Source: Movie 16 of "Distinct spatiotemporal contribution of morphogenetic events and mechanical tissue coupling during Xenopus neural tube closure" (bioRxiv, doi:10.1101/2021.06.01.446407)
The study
The authors use live confocal imaging, single-cell tracking, morpholino knockdown and light-triggered ATP release in Xenopus laevis embryos. They study cell behaviours in the neural plate, the sheet that forms the neural tube, and the role of the neighbouring surface ectoderm.

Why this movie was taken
It follows surface ectoderm cells in a control embryo in two time windows, before (left panel) and after (right panel) apical constriction (shrinking of the cells' outer surfaces) in the neural plate; the figure legend also says "during" for the second window. Green outlines cells and is probably membrane-GFP, though the caption does not name it; labelling is patchy. Coloured dots mark tracked surface ectoderm cells and trailing lines their paths; the colours appear only to tell cells apart. Frames are 3 min apart (21 frames, so about 1 h per panel if none were skipped). No clock, scale bar or orientation label is printed.

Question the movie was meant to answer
How do surface ectoderm cells move, in which direction and how fast, in each time window, and do the two windows differ?

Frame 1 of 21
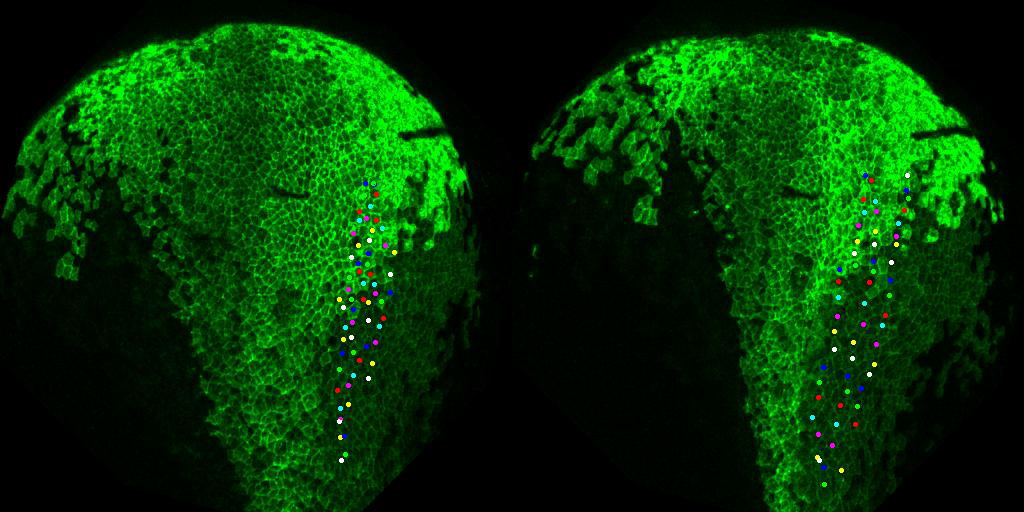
This is the dorsal side of a *Xenopus* neurula, where the neural plate, broad toward the head and tapering toward the trunk, is flanked by surface ectoderm that will eventually cover the closed neural tube. In vertebrate neurulation generally, convergent extension narrows and lengthens the plate, apical constriction by actomyosin shrinks the cells' outer faces and helps bend it, and the folds meet at the midline. The surface ectoderm is mechanically joined to the plate's edge, so it could be pulled medially, push actively, or resist.

The tracked ectoderm cells lie in a strip beside the plate on one side. Their speed and direction before and after constriction begins should show whether ectodermal movement changes with it, though tracking alone cannot identify the force.

In the earlier window, the plate is still wide and its cell outlines are mostly open polygons. In the later window, the labelled trunk region is narrower, and crowded, bright membranes line the plate near the tracked strip, consistent with smaller apices or a rising fold, although uneven labelling could contribute. Similar labelled patches suggest the same embryo in both windows; if so, the lateral ectoderm has already shifted toward the midline. No tracks have accumulated yet, so neither speed nor direction can be judged.

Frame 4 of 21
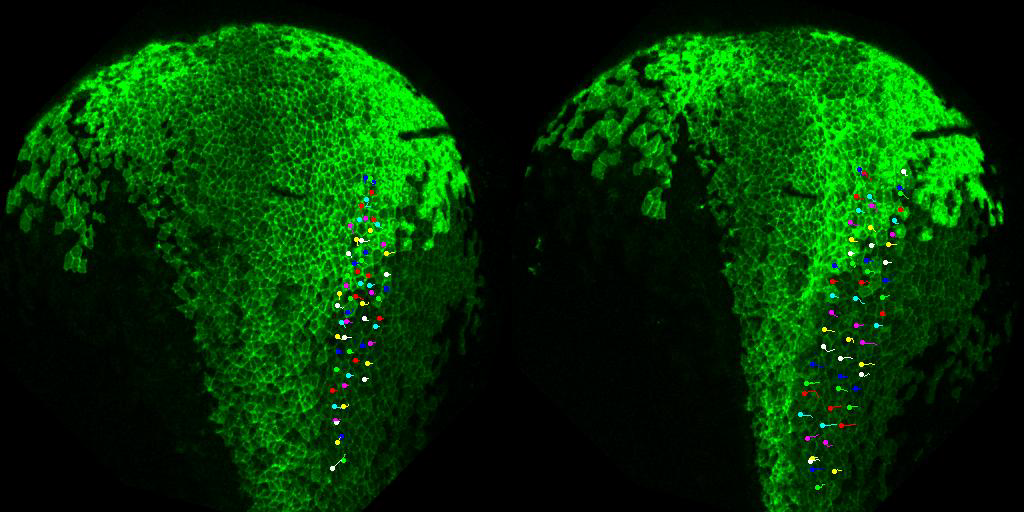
The surface ectoderm is moving toward the midline as a coherent sheet in both windows, and it already moves faster in the later one. Over the roughly 9 min covered, most tracked cells before constriction have shifted only slightly toward the plate, whereas many trunk-level cells in the later window have left medial tracks about two to three times as long. Cells nearer the head have moved less there, and some are also drifting headward. The short tracks advance unevenly, so these rates are provisional.

Neighbours keep their relative order, as expected of cells joined by junctions rather than migrating singly. On the opposite side, labelled ectoderm patches also move medially in both windows, which argues against simple embryo drift.

Medial movement before constriction suggests that apical constriction is not its only driver; convergent extension of the plate could be drawing the ectoderm in. Faster movement later fits added pull from constricting plate cells, but active ectodermal pushing would look similar.

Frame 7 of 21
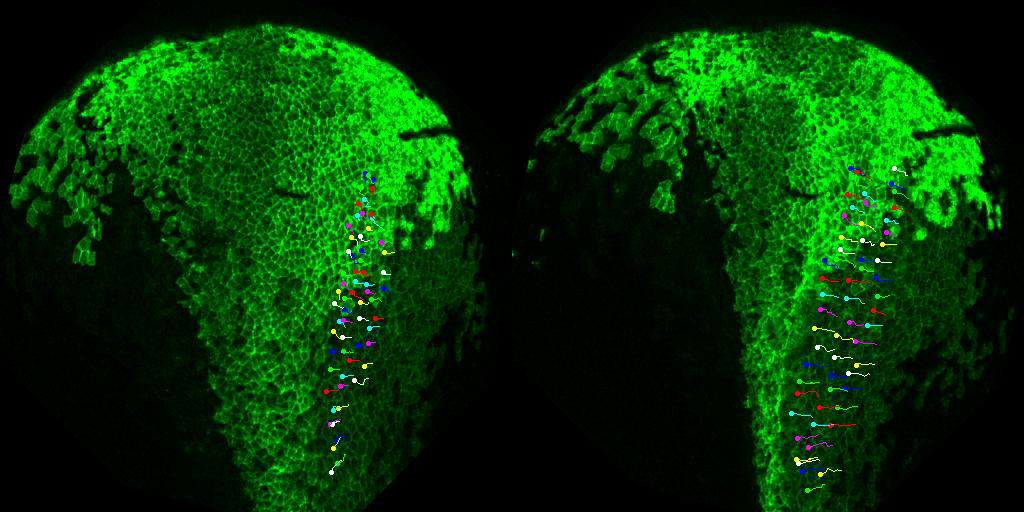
The surface ectoderm keeps moving medially in both windows, still clearly faster in the later one. Over these 9 min or so, most later-window cells advance about two to three times as far as those before constriction. Cells near the head now nearly keep pace with trunk cells, so the slower head movement I noted earlier did not persist. Before constriction, the opposite ectoderm patch moves further medially than most tracked cells; slight embryo drift or rotation could therefore make the tracked side look too slow.

The crowded plate margin shifts medially along with the nearest ectoderm in the later window, as expected if the two tissues are attached, but this fits either pulling or pushing. In both windows, tracks near the head slant headward while some of the rearmost slant tailward. This suggests that the ectoderm also lengthens slightly along the body axis, probably coupled to convergent extension.

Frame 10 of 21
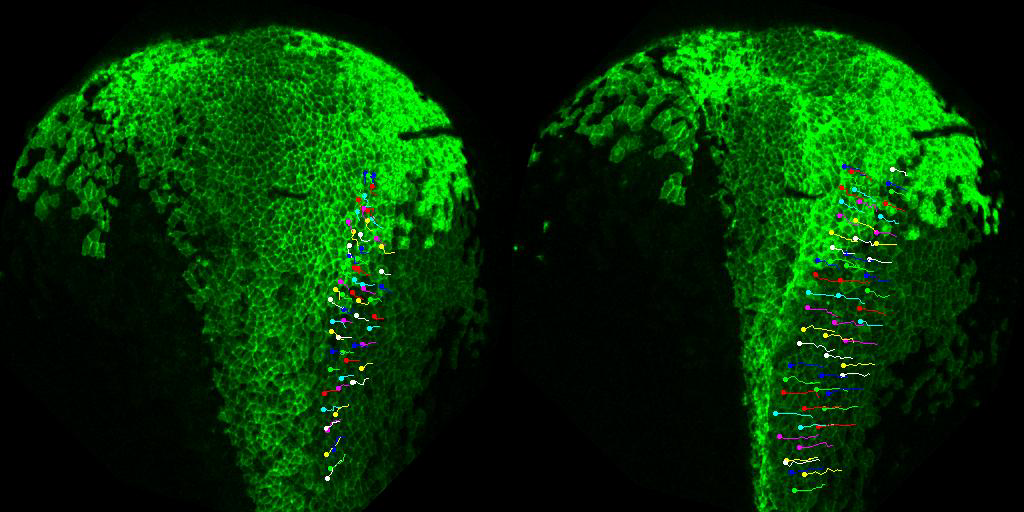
The surface ectoderm now differs more sharply between the windows. Before constriction, most tracked cells barely advance medially, although the few rearmost still move in; at trunk level in the later window, cells cover roughly three or more times the earlier distance. Cells toward the head advance only about half as far as the trunk again, so the catch-up I noted last time did not last.

In the later trunk, the labelled plate narrows as its bright margin moves medially with the ectoderm, while its opposite labelled edge stays nearly still. Drift alone therefore cannot explain the motion; shrinking apices and continued convergent extension could both contribute. The trunk plate is also narrowing before constriction: since the start, the gap between the innermost tracked ectoderm and the opposite labelled edge has shrunk by about a fifth, partly because that edge moves inward. This is what convergent extension would produce. Inner and outer ectoderm rows advance similarly, without a consistent gradient to separate pulling from pushing.

The opposite ectoderm patch near the head moves medially by similar amounts in both windows, so the speed-up may be regional, or drift may mask earlier movement on the tracked side. Before constriction, tracks still splay headward and tailward; later rear tracks run almost straight medially.

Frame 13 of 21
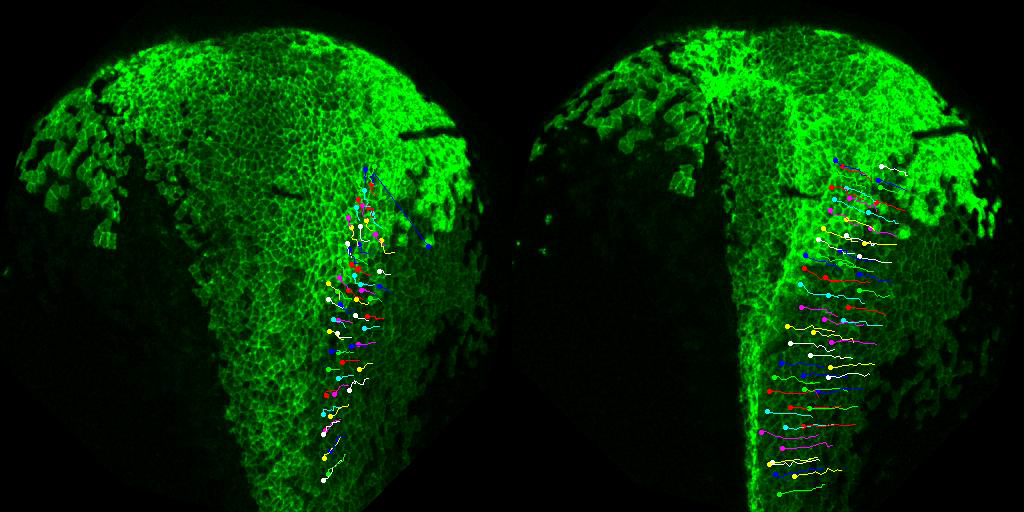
The surface ectoderm keeps streaming medially in the later window, while before constriction most reliably tracked cells almost stall and the rearmost creep tailward. In the earlier window, one long straight jump near the head is probably a tracking error, since neighbouring cells do not make it.

The opposite ectoderm patch still moves medially before constriction, by about as much as many later-window tracked cells. Asymmetric movement or drift could therefore exaggerate the difference between windows.

Later head-level cells speed up and now advance about three-quarters as far as trunk cells, so the head lag has shrunk without disappearing. Their headward slant is partly shared by the opposite patch, so some of it may be drift.

In the later trunk, the crowded plate band loses a quarter or more of its width in these 9 min and brightens as its membranes pack together, and some inner ectoderm cells have closed on its margin. This fits shrinking apices or a rising fold that hides plate surface. Outer cells keep pace without obvious widening of the sheet, as a coherent epithelium would whether pulled or pushing.

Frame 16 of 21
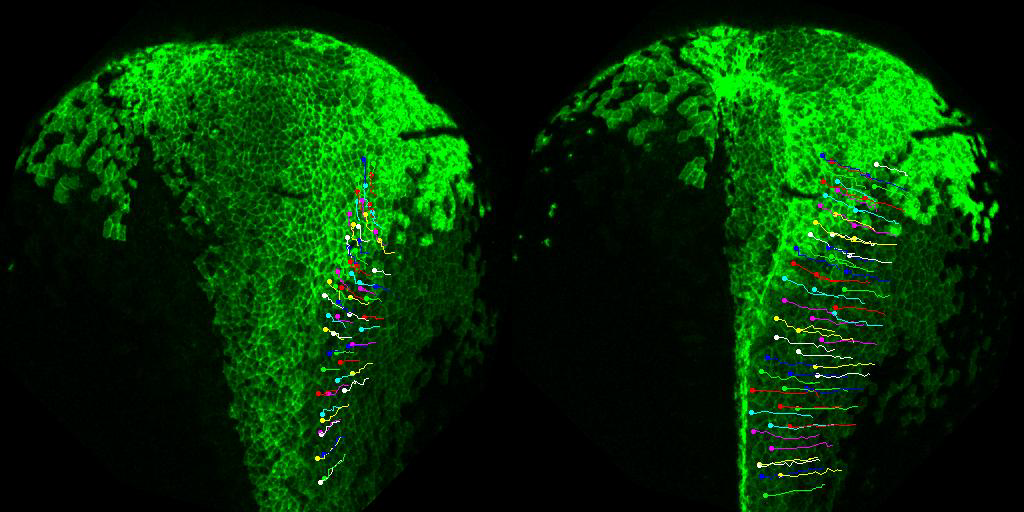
The later-window surface ectoderm keeps converging steadily on the midline. Tracked trunk cells gain on average about three times the distance of their earlier-window counterparts, and head-level cells still advance about three-quarters as far as the trunk. Before constriction the trunk cells have not stalled after all: several of them creep medially again, so slow convergence there is intermittent. The long jump near the head has vanished, supporting a tracking error.

In the later trunk, the labelled plate is now a thin bright band and the innermost ectoderm has nearly reached it. Plate apices are probably still shrinking, but a fold tucking plate cells out of the imaged plane would look the same. The band's opposite edge, nearly still until frame 10, now shifts the same way as the ectoderm, by up to about half its distance in the rear trunk. Part of the trunk displacement is therefore shared by the whole region and is not approach to the plate. Inner and outer ectoderm rows still advance by broadly similar amounts, so pulling and pushing remain unresolved.

Before constriction, tracked head-level cells move mainly headward. The opposite patch shifts headward and medially in both windows, so drift or rotation may contribute alongside axial extension.

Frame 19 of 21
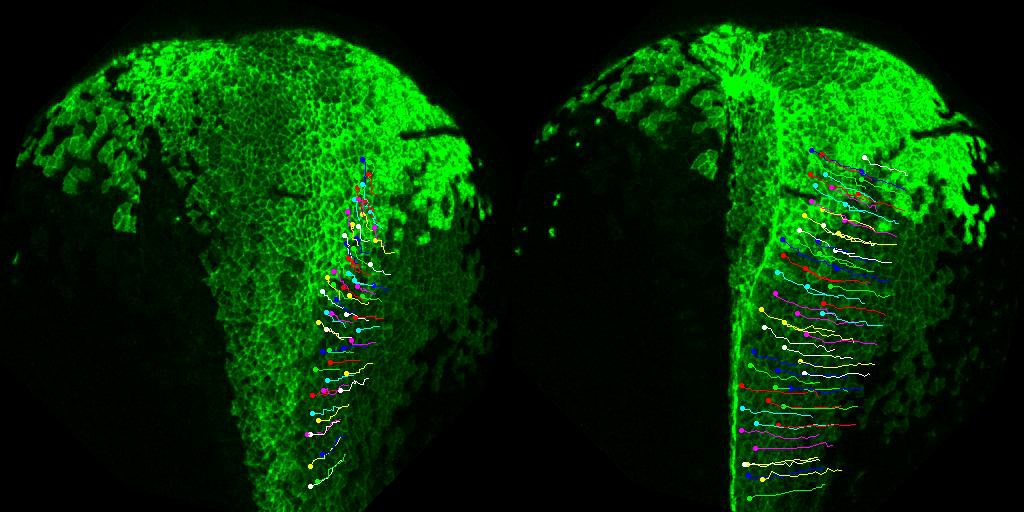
The surface ectoderm is still converging in both windows, but the contrast now depends on position along the body. Before constriction, trunk cells advance medially again, several nearly as far as the slower of their later-window counterparts, while tracked head-level cells almost stop. In the later window, head-level cells keep advancing about three-quarters as far as the trunk. Slow early convergence therefore looks uneven rather than absent, and the sustained, widespread movement is what distinguishes the later window.

At head level in the later window, the plate narrows as its tracked-side margin moves inward and its opposite edge shifts slightly toward it. Continued apical shrinkage, probably with fold elevation, could produce this.

In the later trunk, the whole thin plate band keeps shifting along with the ectoderm, by about half the ectoderm's distance. Some trunk displacement is therefore probably tissue-wide drift or rotation, although the opposite head-level patch moves the other way, so convergence is real. Inner and outer rows still advance similarly, leaving the force source unresolved.

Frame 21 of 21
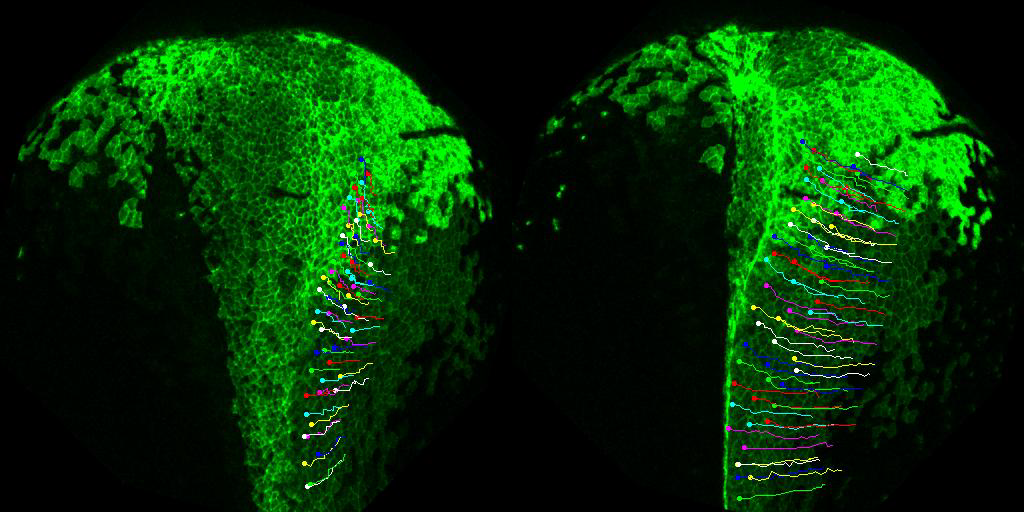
The surface ectoderm ends both windows still converging on the midline as a cohesive sheet, more slowly before constriction. In this last interval, most tracked trunk cells in the later window move medially roughly one and a half to two times as far as their earlier counterparts, while early head-level cells barely advance. Over the full hour, later trunk tracks are about two and a half times longer medially.

Before constriction, the trunk plate has nonetheless narrowed by nearly half, as convergent extension would predict. Its last frame matches the first frame of the later window almost cell for cell, so the two windows are probably consecutive hours of one recording and the ectoderm speeds up without a break.

The thin trunk plate band again shifts with the ectoderm, accounting for much of its latest displacement; the opposite head-level patch still moves the other way, toward the midline. Drift or rotation may inflate the rate, but does not explain the convergence. Later head-level cells also slant headward with that patch, consistent with axial extension or drift.

Ectoderm therefore moves medially before constriction and faster, more uniformly afterward. Continuous neighbour order and similar inner and outer motion fit a coupled epithelium. Whether plate constriction pulls it or ectoderm pushes would need perturbation of one tissue at a time.

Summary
As the neural plate narrows, the surface ectoderm beside it moves toward the midline as a connected sheet, its cells keeping neighbour order. In the first window (about 60 min), plate cell outlines stay mostly open, yet the trunk plate, measured from the innermost tracked ectoderm to the opposite labelled edge, narrows by nearly half. Convergent extension, known in this tissue, would explain this and could be drawing the ectoderm in. Tracked trunk ectoderm creeps medially, slowest around 18–45 min and then quickening, while head-level cells move mainly headward.

The second window appears to follow directly: its first frame nearly matches the last frame of the first. The ectoderm keeps accelerating, along the whole tracked strip. The crowded trunk plate becomes a thin bright band by about 36–45 min and ends at roughly a fifth of its starting width, with the innermost ectoderm beside it. The head-level plate narrows by about half and stays wider. Shrinking apices probably contribute, although fold elevation could also hide plate surface. The sheet's coherence fits a mechanically coupled epithelium, without showing whether plate pulls or ectoderm pushes. Deep-layer ectoderm cells, reported to migrate medially and pull the superficial layer (PMC5106510), are a third candidate that is not visible here.

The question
Mostly answered, in relative terms. Surface ectoderm moves medially in both windows and farther in the later one: by frame 21, trunk cells have moved medially about 2.5 times as far and head-level cells about six times. That is roughly two to three cell diameters per hour early at trunk level and six to seven later. Early head-level cells go mainly headward, whereas later ones move medially with a headward slant. The rise is gradual, beginning late in the first window.

Absolute speed cannot be given without a scale bar. The trunk plate's opposite labelled edge shifts toward the tracked strip early and away from it later, so embryo rotation may mask early convergence and inflate later convergence. Measured against that edge, trunk ectoderm closes by about the same distance in both windows, so the trunk speed-up depends on the reference, because that edge may itself be converging early. At head level, the opposite patch moves medially about equally in both windows; counting both sides, closure is still about 1.7 times faster later. The movie does not show that constriction causes the speed-up.

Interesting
1. Early head-level ectoderm moves headward while the rearmost cells move tailward (frames 7–21), and the neighbouring head plate slides headward too. The ectoderm may elongate with the plate. The splay is clear, its cause uncertain, since curvature or rotation could contribute. Drift-corrected strain maps, with and without blocking convergent extension only in the plate, would test this.

2. Trunk plate becomes a thin band while head-level plate remains wider (frames 13–21). The trunk starts narrower and also loses a larger fraction of its width. Constriction timing or fold geometry could differ by region. I am confident of the width difference, less of its cause. Three-dimensional imaging with apical area and myosin measurements at both levels would separate these.

3. Inner and outer ectoderm rows advance by similar amounts in the later window, so the tracked strip travels without obvious widening. Patches farther lateral seem to move less, which would mean stretching between them and the strip, but the embryo's curvature could foreshorten their motion enough to explain it. Stretching, division or cell insertion farther out could supply the tissue; that is a guess. Curvature-corrected wide imaging with cell areas and division counts, plus laser cuts lateral to the strip, would test it.

